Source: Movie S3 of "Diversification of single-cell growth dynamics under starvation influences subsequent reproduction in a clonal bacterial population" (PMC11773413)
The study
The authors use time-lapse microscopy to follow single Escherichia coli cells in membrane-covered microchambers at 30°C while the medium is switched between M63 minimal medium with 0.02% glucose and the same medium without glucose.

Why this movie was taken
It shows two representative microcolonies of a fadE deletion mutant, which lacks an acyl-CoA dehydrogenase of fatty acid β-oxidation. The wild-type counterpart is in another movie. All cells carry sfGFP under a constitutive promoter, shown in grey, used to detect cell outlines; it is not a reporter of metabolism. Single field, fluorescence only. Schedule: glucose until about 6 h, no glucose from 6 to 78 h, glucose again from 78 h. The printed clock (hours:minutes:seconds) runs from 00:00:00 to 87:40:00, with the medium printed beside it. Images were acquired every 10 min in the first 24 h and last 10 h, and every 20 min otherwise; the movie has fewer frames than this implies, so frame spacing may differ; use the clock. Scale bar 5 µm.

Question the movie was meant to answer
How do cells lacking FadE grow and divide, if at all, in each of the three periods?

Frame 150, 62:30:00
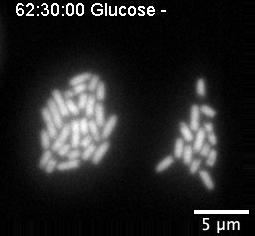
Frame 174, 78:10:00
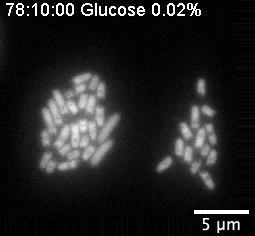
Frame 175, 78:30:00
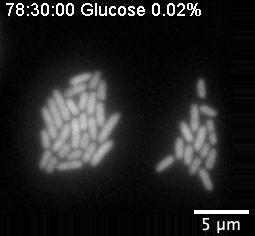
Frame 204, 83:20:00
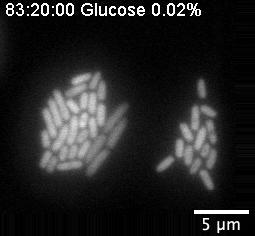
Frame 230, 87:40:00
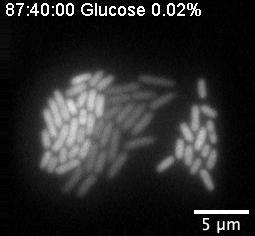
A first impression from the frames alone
Fast re-expansion on glucose is uncoupled from growth. Seen: shrunken cells regain their earlier length between 78:10 and 78:30, gaps close and sfGFP becomes even, yet these cells neither elongate measurably nor divide during the next 9 h. The two growing rods barely change in the same interval, which argues against a focus or whole-field cause. Inference: the cells still have an envelope tight enough, and probably enough uptake and energy, to restore solutes and water, but fail at a later step such as biosynthesis or replication. They may therefore not have been dead when glucose arrived. A change in osmolarity at the medium switch could also cause swelling without metabolism.

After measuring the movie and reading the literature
Starved bacteria refill at refeeding without growing
After three days without glucose, 35 of 35 non-growing E. coli cells lacking FadE became more dilute inside within 20 minutes of fresh glucose medium, and 24 visibly lengthened, yet none of the 35 grew over the next nine hours; whether glucose or simply fresh medium caused it is untested.

What caused the refilling is not tested by these movies: there is no glucose-free flush and no energy reporter. What was seen is firm, within one movie of two microcolonies.

In this fadE mutant the fluorescent cytoplasm slowly withdraws inside its outline over roughly the last 19 hours of starvation, leaving dark gaps at poles and sometimes mid-cell. Between frames stamped 78:10 and 78:30 it refills. Relative to the two growing rods, 35 of 35 non-growing objects become dimmer by more than 5%, and 24 of 35 lengthen by at least a pixel; in neighbouring frame pairs 0-2 dim and 0-3 lengthen. Mean length goes from 2.19 to 2.47 µm, against 2.42 µm at 43 h. Total signal in the right colony changes by -0.8%, so protein was diluted rather than made or lost. I then followed all 35 to the end: none lengthened or thinned further, while the two rods produced the dim new cells (lineage of the dim cells judged by eye).

Some measurements cut against the first description. Eleven of 35 non-growers were already as full as the rods before the switch and eleven did not measurably lengthen, so a full cytoplasm does not predict regrowth. The dilution weakens to 29 of 35 by frame 180. Wild-type movies show no dilution at their switch, but they had little shrinkage to reverse, so they are not replicates.

The first reader's inference is therefore only partly supported. A membrane that retains GFP was not broken open; uptake and energy are not shown, and ion leak is not excluded. The Methods add a confound: flow stopped six hours into starvation and restarted as a fast flush together with glucose. I put glucose-driven recovery at about 47% and passive refilling by fresh medium at about 40%. Gradual late onset and little shrinkage in wild type favour the first. Dilution in every non-grower, and a published osmotic experiment in which 60% of cells regained volume but failed to grow (PMC3325977), favour the second.

The paper shows the shrunken cells and falling area in Fig. 5 and reports 4 regrowers of 626; I found no mention of refilling. Figs 1, 2, S15 and S16 do not show it. What remains as new is narrow: refilling at refeeding, after starvation shrinkage in a beta-oxidation mutant, in 35 cells that do not grow in nine hours. Reversible starvation shrinkage itself is, from memory, already published. The deciding test is a glucose-free flush before glucose, imaged every minute.

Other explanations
(1) Passive osmotic or other effect of fresh medium, about 40%. For: flow stopped 6 h after the downshift and restarted at 15 ml/h only with glucose, so osmolarity, pH and oxygen may have changed; withdrawn cytoplasm can expand with no wall resistance; after 3-molal sucrose, return to normal medium gave immediate rehydration, 60% of cells regaining volume but not growing (PMC3325977); even the 11 non-growers that looked full were diluted, as a field-wide change would give. Against: 0.02% glucose itself adds only about 1 mOsm, in the wrong direction; shrinkage began long after flow stopped; 2 of 2 rods not diluted (they may have osmoregulated); wild type not diluted.
(2) Loss of ion homeostasis, swelling as part of dying, about 11%. For: 0 of 35 grew. Against: sfGFP retained 9 h; synchrony with the switch. Retained GFP does not exclude ion leak.
(3) Focus, drift, display or splice artefact, about 2%. Against: 2 rods in frame unchanged, shift below 0.5 px, total conserved, dilution persists.
(4) New sfGFP or true growth: rejected; total constant and lengths flat.

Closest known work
Nearest opened: PMC3325977. Same: E. coli cells recover volume at once on return to normal medium, 60% without later growth. Differs: imposed 3-molal sucrose, no starvation, no glucose question. Left as new: the same separation of refilling and growth at refeeding, after starvation shrinkage in a beta-oxidation mutant.
PMC6217170 (opened): starved, non-dividing E. coli use glucose pulses for metabolism and biosynthesis within minutes. No volume change in the passages read.
PMC8858994 (opened): late or absent regrowth after stationary phase, marked by aggregates. No refilling in the passages read.
PMC10113371 (opened): membrane damage and death in carbon-starved E. coli. No refeeding swelling in the passages read.
Memory only, untested leads: Shi et al., PNAS 2021, reversible starvation shrinkage of E. coli cytoplasm with fast expansion on refeeding (guessed PMC id absent; not returned by searches 19, 21, 28); Schink et al. on ion homeostasis and plasmolysis (not returned by searches 20, 34).

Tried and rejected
Focus, drift, display scaling, new sfGFP and protein leakage. Wild-type fill rise (19 of 51) not counted as refilling because cells moved and no dilution occurred, but it cannot be wholly dismissed. My earlier statement that only the two regrowers lacked gaps was wrong and is withdrawn: 11 of 35 non-growers were equally full. My earlier limit of the no-growth claim to 12 cells is replaced by tracking 35 of 35. Also against a strict reading: raw brightness dimmed in 28 of 35 cells in the control pair 176-177 through field-wide flicker, which normalising to the rods removes (0 of 35); the relative dilution weakens from 35 to 29 of 35 by frame 180; fill then falls slightly, 0.979 to 0.963 by frame 190.

